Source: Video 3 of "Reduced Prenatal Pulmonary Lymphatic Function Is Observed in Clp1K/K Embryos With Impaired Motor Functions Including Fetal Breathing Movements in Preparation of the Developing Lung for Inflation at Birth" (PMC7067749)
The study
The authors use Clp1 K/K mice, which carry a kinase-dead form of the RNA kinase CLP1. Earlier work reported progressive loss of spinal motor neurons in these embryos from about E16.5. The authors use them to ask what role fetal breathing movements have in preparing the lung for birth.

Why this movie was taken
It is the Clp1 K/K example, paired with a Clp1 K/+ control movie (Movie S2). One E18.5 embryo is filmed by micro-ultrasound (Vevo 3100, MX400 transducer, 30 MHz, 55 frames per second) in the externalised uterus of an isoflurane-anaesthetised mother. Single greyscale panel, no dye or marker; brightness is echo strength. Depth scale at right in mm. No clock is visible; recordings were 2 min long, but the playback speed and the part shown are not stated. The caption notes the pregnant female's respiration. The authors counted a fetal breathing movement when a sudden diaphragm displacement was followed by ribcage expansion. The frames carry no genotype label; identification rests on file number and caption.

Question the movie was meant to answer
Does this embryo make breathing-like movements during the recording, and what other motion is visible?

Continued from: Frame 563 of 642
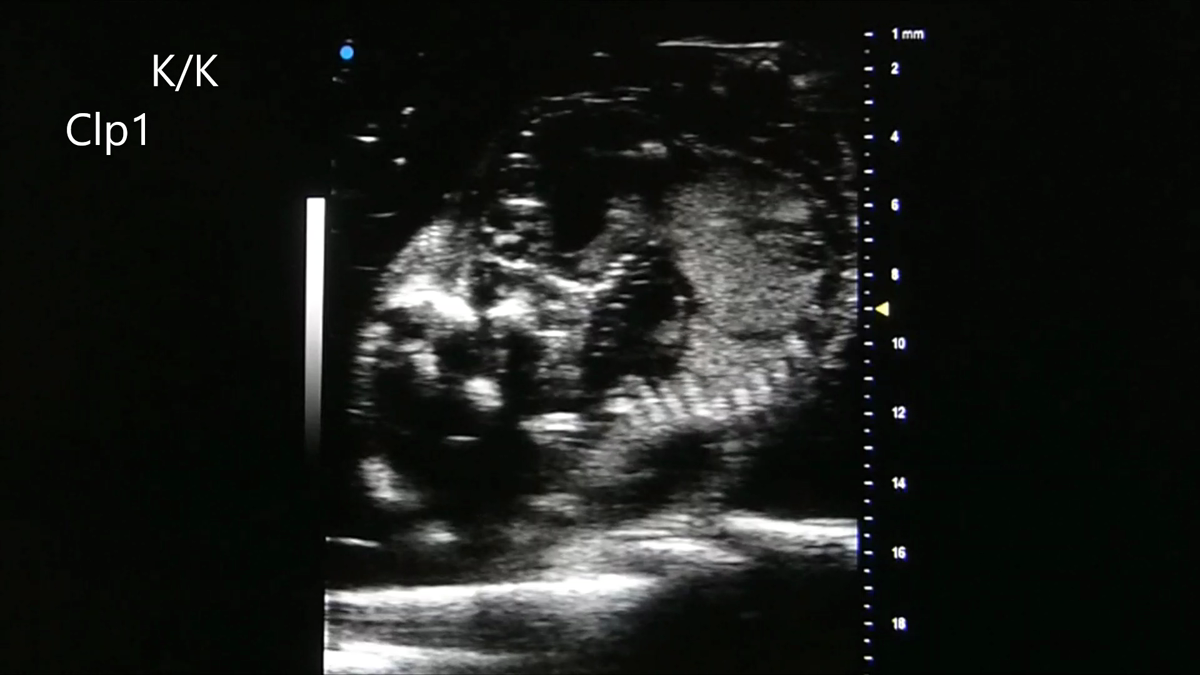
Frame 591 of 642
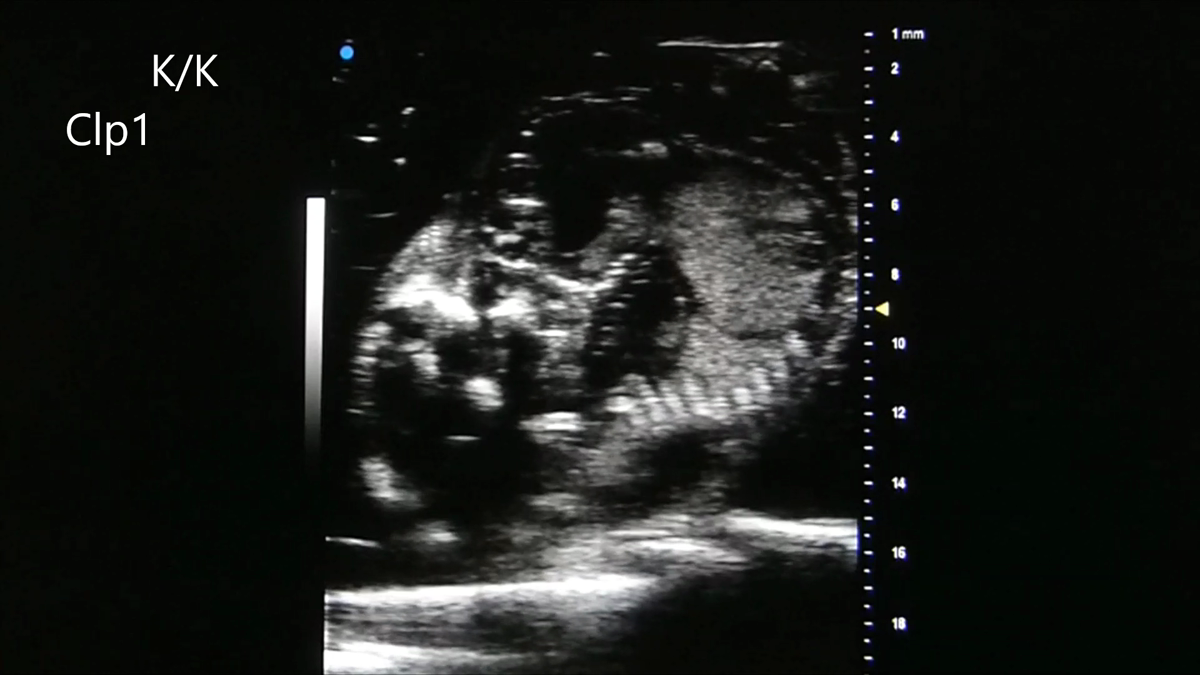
The mother probably breathes again near frame 572, on the predicted beat, and the fetus is once more only carried along. The trunk is at rest through 568. By 572 the probable liver has narrowed and its internal echoes have smeared, the dark gap behind it has opened, and the tail-ward end of the rib-like row tilts more steeply. The tissue boundary beneath the fetus tilts and blurs too, so the force again seems to come from outside. Recoil is partial at 577 and nearly complete by 582, and the trunk is still through 591. Pushes from 28 to 573 now span thirteen intervals of about 42 frames.

The ribs tilt without spreading, so I see no fetal diaphragm contraction during the push or the rest after it. The small chest echo is dim at the push and clear by 577, with the border drawn slightly toward the head, before the trunk has fully resettled. Recoil overlaps it, but it falls on time, about 22 frames after the heartbeat near 554, so another heartbeat is the likelier reading.

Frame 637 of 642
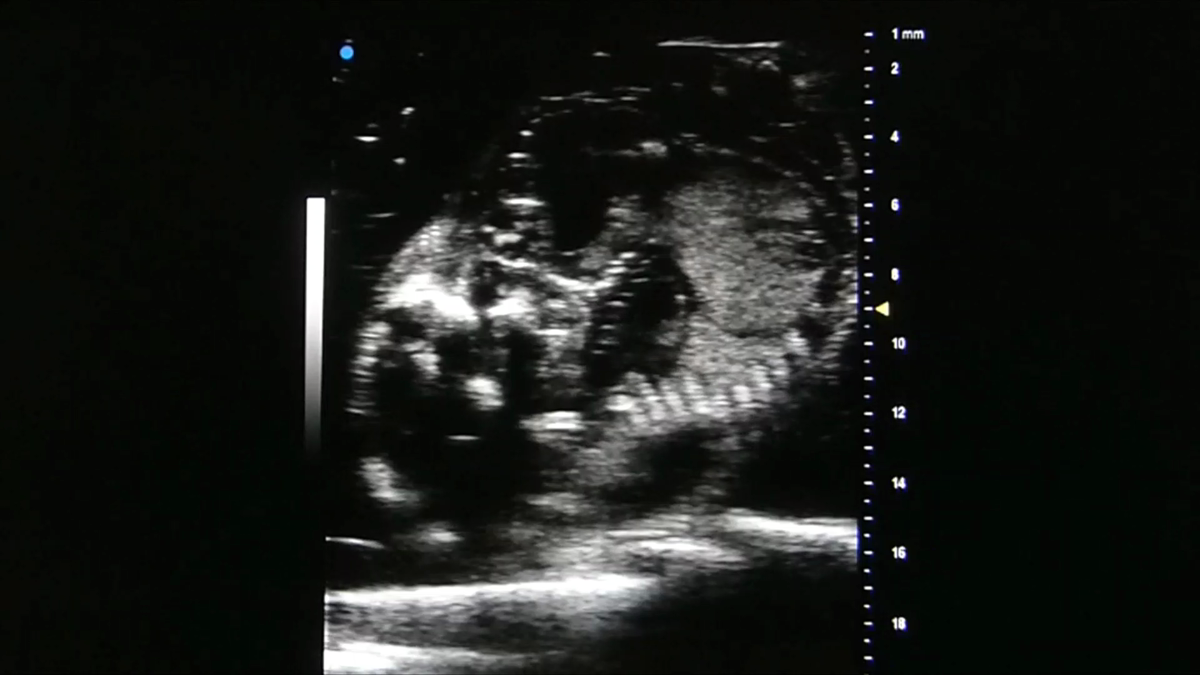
The mother probably breathes once more as the recording nears its end, and the fetus is again only carried along. Between about frames 613 and 619 the tail-ward trunk tilts, the probable liver narrows beside a wider dark gap, the far end of the rib-like row is displaced, and the tissue boundary beneath the fetus shifts and blurs. Recoil is well advanced by 622, and the fetus then rests to 637. Pushes from 28 to 617 make fifteen in all, about 42 frames apart with none skipped.

The ribs keep their spacing and the chest-liver border is never pulled toward the abdomen on its own, so neither diaphragm displacement nor ribcage expansion appears. Probable heartbeats near 599 and 621 again draw that border slightly toward the head and tighten the small chest echo, so the heart continues on its 22-frame pace to the end. Across the movie, I see passive carriage, probably by maternal breathing, and a regular cardiac-like pulse, but no fetal breathing movement. That fits failing phrenic motor output in Clp1 K/K embryos while the heart, which needs no motor neurons to beat, carries on. One clip still cannot exclude anaesthetic depression, a normal pause or very small jerks.

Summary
An E18.5 fetus should practise breathing: brainstem bursts drive phrenic motor neurons, the diaphragm pulls, and the liquid-filled lung stretches. This Clp1 K/K fetus shows no such movement and is instead moved from outside. Fifteen times, every 42 frames from near 28 to near 617, its tail-ward trunk is shoved and recoils within roughly 10 to 15 frames, together with the tissue beneath it. The mother's breathing is the probable pacemaker. The head is jolted each time by about 0.1 mm, and the chest-liver border tilts with the trunk, but the ribs never spread.

A second, smaller rhythm lies inside the chest. The echo beside the chest-liver border tightens and brightens while that border is drawn about 0.1 mm toward the head, then relaxes. It repeats about every 22 frames at first and again from about 373 on, with mostly longer, irregular intervals of 20 to 36 frames between. It does not follow the mother, the ribs do not join in, and it runs opposite to a diaphragm pull, so it is very probably the heartbeat.

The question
I see no breathing-like movement: no sudden pull of the chest-liver border toward the abdomen followed by ribcage expansion, either at rest (for example 210 to 230, 292 to 317, 460 to 482) or during pushes. Between pushes the facial bones stay within about 0.01 mm of a smooth course, and the ribs show no excursion like those in the control. The other motion is passive displacement, probably by maternal respiration (28, 70, 111, 195, 321, 447, 490, 573, 617), the cardiac-like pulse (309, 441, 464, 553), and slow drift. The Clp1 K/+ control clip has a similar maternal beat, about 43 frames, but adds three irregular episodes (near frames 53 to 75, 265 to 290 and 547 to 570) in which liver, ribs and spine shift by up to about 0.5 mm. These start while the deep tissue is still, so the control moves itself; I cannot say how much is breathing and how much is trunk flexion. Nothing similar appears in the K/K clip. This fits failing phrenic drive, and the control makes anaesthesia a weaker sole explanation, but one short clip of each cannot exclude a pause, a different anaesthetic depth or very small jerks.

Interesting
The fetus shifts stepwise. From the push near 322 onward, most of the movement along the trunk happens at the pushes, each leaving the facial bones roughly 0.01 to 0.04 mm further tail-ward, about 0.2 mm by the end, with only slow creep between. Passive ratcheting of a slack fetus by maternal breaths is the likely cause; uterine tone could contribute. I am confident of the steps and unsure of the cause. Tracking skull and uterine wall in both genotypes, with and without a uterine relaxant, would test it.

The fetus makes no trunk or head movement of its own, while the control does. Motor failure may extend beyond the phrenic pool. My confidence is low to moderate, because the two clips show different views and single embryos. Scoring limb and trunk movements in littermates, with stimulation and graded anaesthesia, would help.

The probable heart slows from about 22 to about 30 to 35 frames per beat between about 131 and 373, then recovers, while the mother's pace is constant. If each file frame were one acquired frame at 55 per second, which is not stated, the quick pace would be about 150 beats per minute and the mother's about 79 breaths per minute; 219 beats per minute is reported at E17.5 under light isoflurane (PMC3951091). A passing drop in fetal oxygen, uterine compression or anaesthesia might explain the slowing. My confidence in the heartbeat is high, in its cause of slowing low. M-mode or Doppler with a clock would settle both.

